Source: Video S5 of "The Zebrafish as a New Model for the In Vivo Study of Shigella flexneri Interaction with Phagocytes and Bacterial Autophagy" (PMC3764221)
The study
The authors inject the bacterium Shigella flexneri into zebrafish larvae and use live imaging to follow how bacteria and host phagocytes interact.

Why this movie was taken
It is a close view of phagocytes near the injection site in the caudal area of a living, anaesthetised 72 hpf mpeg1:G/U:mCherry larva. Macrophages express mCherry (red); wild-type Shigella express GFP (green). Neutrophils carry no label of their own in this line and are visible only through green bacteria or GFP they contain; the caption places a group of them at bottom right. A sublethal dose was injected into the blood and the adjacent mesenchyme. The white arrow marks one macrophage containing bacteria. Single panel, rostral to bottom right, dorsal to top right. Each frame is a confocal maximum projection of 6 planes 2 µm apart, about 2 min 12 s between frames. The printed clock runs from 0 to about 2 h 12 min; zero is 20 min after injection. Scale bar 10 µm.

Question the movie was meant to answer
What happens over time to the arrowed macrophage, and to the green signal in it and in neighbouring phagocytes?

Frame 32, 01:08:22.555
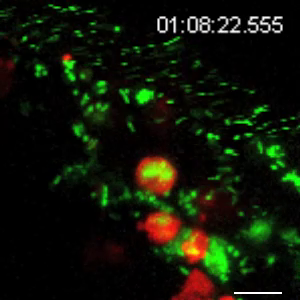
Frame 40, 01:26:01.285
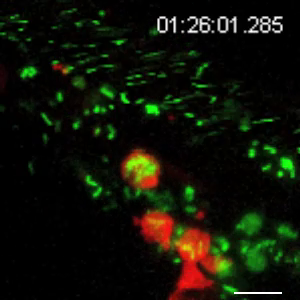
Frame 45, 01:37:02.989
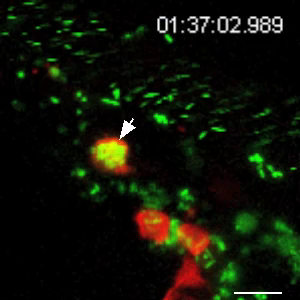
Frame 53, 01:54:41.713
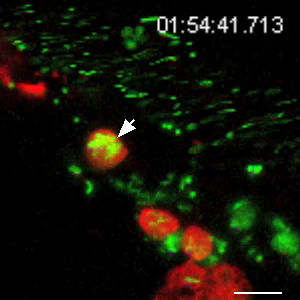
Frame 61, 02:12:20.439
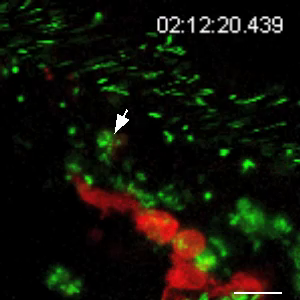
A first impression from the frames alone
Bacterial cap disperses through the macrophage about 30-40 min before it loses mCherry. Frames: from about frame 16 to 38 the GFP stays as one lobed cap opposite GFP-poor, mCherry-filled cytoplasm. Between frames 38 and 45 it spreads as a coarse network through most of the cell, mCherry concentrates in a small patch that draws out into a tail, and the cell shifts caudally and contracts. By frame 53 the cap partly returns and the cell widens, and the next frame has lost most mCherry. Known: in mammalian macrophages Shigella escapes its vacuole before triggering death. Inference: the dispersal may mark bacteria leaving a shared compartment, which would put a visible warning state well before lysis. Rotation of the sphere, simple compaction, some growth or re-clustering could give the same projection.

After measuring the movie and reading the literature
Bacterial spread before macrophage death may be viewpoint
In one infected zebrafish macrophage the bacteria seem to spread across the cell about half an hour before it dies, but the spread reverses within about two minutes and was not seen before two other filmed deaths, so a moving, turning cell in flattened images is the likelier, though untested, explanation.

A macrophage that has taken up many Shigella sits rounded for over an hour with its bacteria in a lobed cap. The first reader saw the cap spread through the cell about 30 minutes before death and proposed that the bacteria had left a shared vacuole. That cause could not be tested: there is no vacuole or membrane marker, no z-stack and no type III mutant at this scale.

The spread itself is seen, in one cell, once. Green covers 0.35 of the outline in frames 16-37, 0.45 in 39-41, 0.55 in 42-50, then 0.43 in 51-53; mCherry is lost at frame 54. A bacteria-free mCherry corner forms and draws out, and the cell moves 9.6 um caudally. Neighbour A does not jump with it, so this is not stage drift.

The counts speak against a pre-death state. Two other dying macrophages in Video S3 show no such rise (0 of 2): coverage drifts from 0.70 to about 0.56 in cell 3 and stays at 0.44-0.51 in cell 5 until the frame before mCherry loss. They are more loaded and partly saturated, and three further tracked cells were not measured. In the arrowed cell the spread reverses in one 2-minute interval while it is still intact; freed bacteria would not be expected to regroup so fast (inference). A similar spread at frames 3-5, just after uptake, was survived by 110 minutes.

A changed view is my best explanation (55%), inferred rather than shown. The movie is a maximum projection; in a simple model an unchanged cap tilted by roughly 30-75 degrees gains the observed area in 9 of 12 geometries. Both channels brighten together and become correlated, as if bacteria now overlie the cell body. Against it: the protrusion is real shape change, cap steps do not track displacement overall (p=0.36), model offsets are larger than measured, and although 3 of 3 survivors examined in Video S1 rearranged their bacteria, none showed an equal rise. Active redistribution therefore stays at 30% and vacuole escape at 8%.

The source paper does not mention the event, and Fig. 3C skips it, showing this cell only at 0:00, 1:50, 1:54 and 1:56. The paper itself warns that live images cannot fully establish cytosolic invasion. Cytosolic Shigella triggering macrophage death is known in vitro (PMC6918081), and rapid fluorophore loss minutes after membrane permeabilisation is known for pyroptosis (PMC5682879). My searches found no report of a dispersal precursor. One cell, one view: low interest.

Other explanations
1. True redistribution inside the cell without vacuole rupture (contraction pushing cytoplasm into a protrusion, bacteria or vacuoles rearranged): 30%. For: visible protrusion, smaller outline, the survivors show no equal rise. Against: reversal in one frame; contraction began some 20 frames earlier.
2. Escape from a shared vacuole as a pre-lytic state (first reader): 8%. For: cytosolic Shigella exist in these larvae (septin cages, PMC3764221) and cytosolic bacteria are needed for macrophage death in vitro (PMC6918081). Against: re-capping before death; 0 of 2 other measured deaths show the rise (Video S3 cell 3 falls 0.70 to about 0.56; cell 5 stays 0.44-0.51 until the frame before mCherry loss). Limits: those cells carry more bacteria, are partly saturated and were filmed at lower magnification, so a late small dispersal could be missed; an escape earlier than the window is not excluded.
3. Bacterial growth: 4%. Green sum rises 131 to 154 (about 18%), but red sum rises 154 to 169 (about 10%), and green falls slightly on re-capping (149).
4. Pure focus, stage, threshold or display artefact: 3%. Neighbour A does not change in step (it is 1 cell) and the Otsu measure agrees.
The re-widening in the last 3 frames (area 1096 to 1148-1167, about 5%) could be pre-lytic swelling; inference from one cell.

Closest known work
Nearest: PMC3764221 (source, opened): same movie; reports rounding, bursting and cytosolic invasion in general. Left unreported: the redistribution, its reversal and its timing, in one cell.
PMC6918081 (opened in passages): cytosolic Shigella are needed for human macrophage death and vacuole escape needs the T3SS; bulk in vitro assays, no single-cell redistribution.
PMC5682879 (opened in passages): in single murine macrophages movement stops and swelling starts at membrane permeabilisation, and cytosolic fluorophore is lost rapidly 4-5 min later. Similar: abrupt mCherry loss and slight late widening; different: toxin-triggered in culture, no bacterial arrangement, minutes rather than 30 min.
PMC5894947 (review, opened in passages): macrophage death mechanisms not fully understood; no redistribution in the passages read.
Seen in search only: PMC4820437, PMC3271072. Searches 24, 25, 29, 30, 35 and 38 gave no title or abstract reporting bacterial dispersal as a visible precursor of macrophage lysis in vivo; that is absence from those results, not proof.

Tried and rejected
Stage drift, duplicated frames, threshold/display scaling and saturation do not create the change. Growth: weak, red rises too. Simple compaction: area was already falling from frame 16. General link between cap-area steps and displacement: not significant, which goes against the motion-linked view reading. First Video S3 measurement used too small a disc, near ceiling for cell 3; replaced by whole-cell outlines. Absolute-threshold steps for surviving cell c in Video S1 (+0.29/-0.30) may include tracking jumps (off-centre crops c110-c112) and are not used; cell d was not re-measured with the relative threshold. Neighbour B in Video S5 lost its track; only A is used.

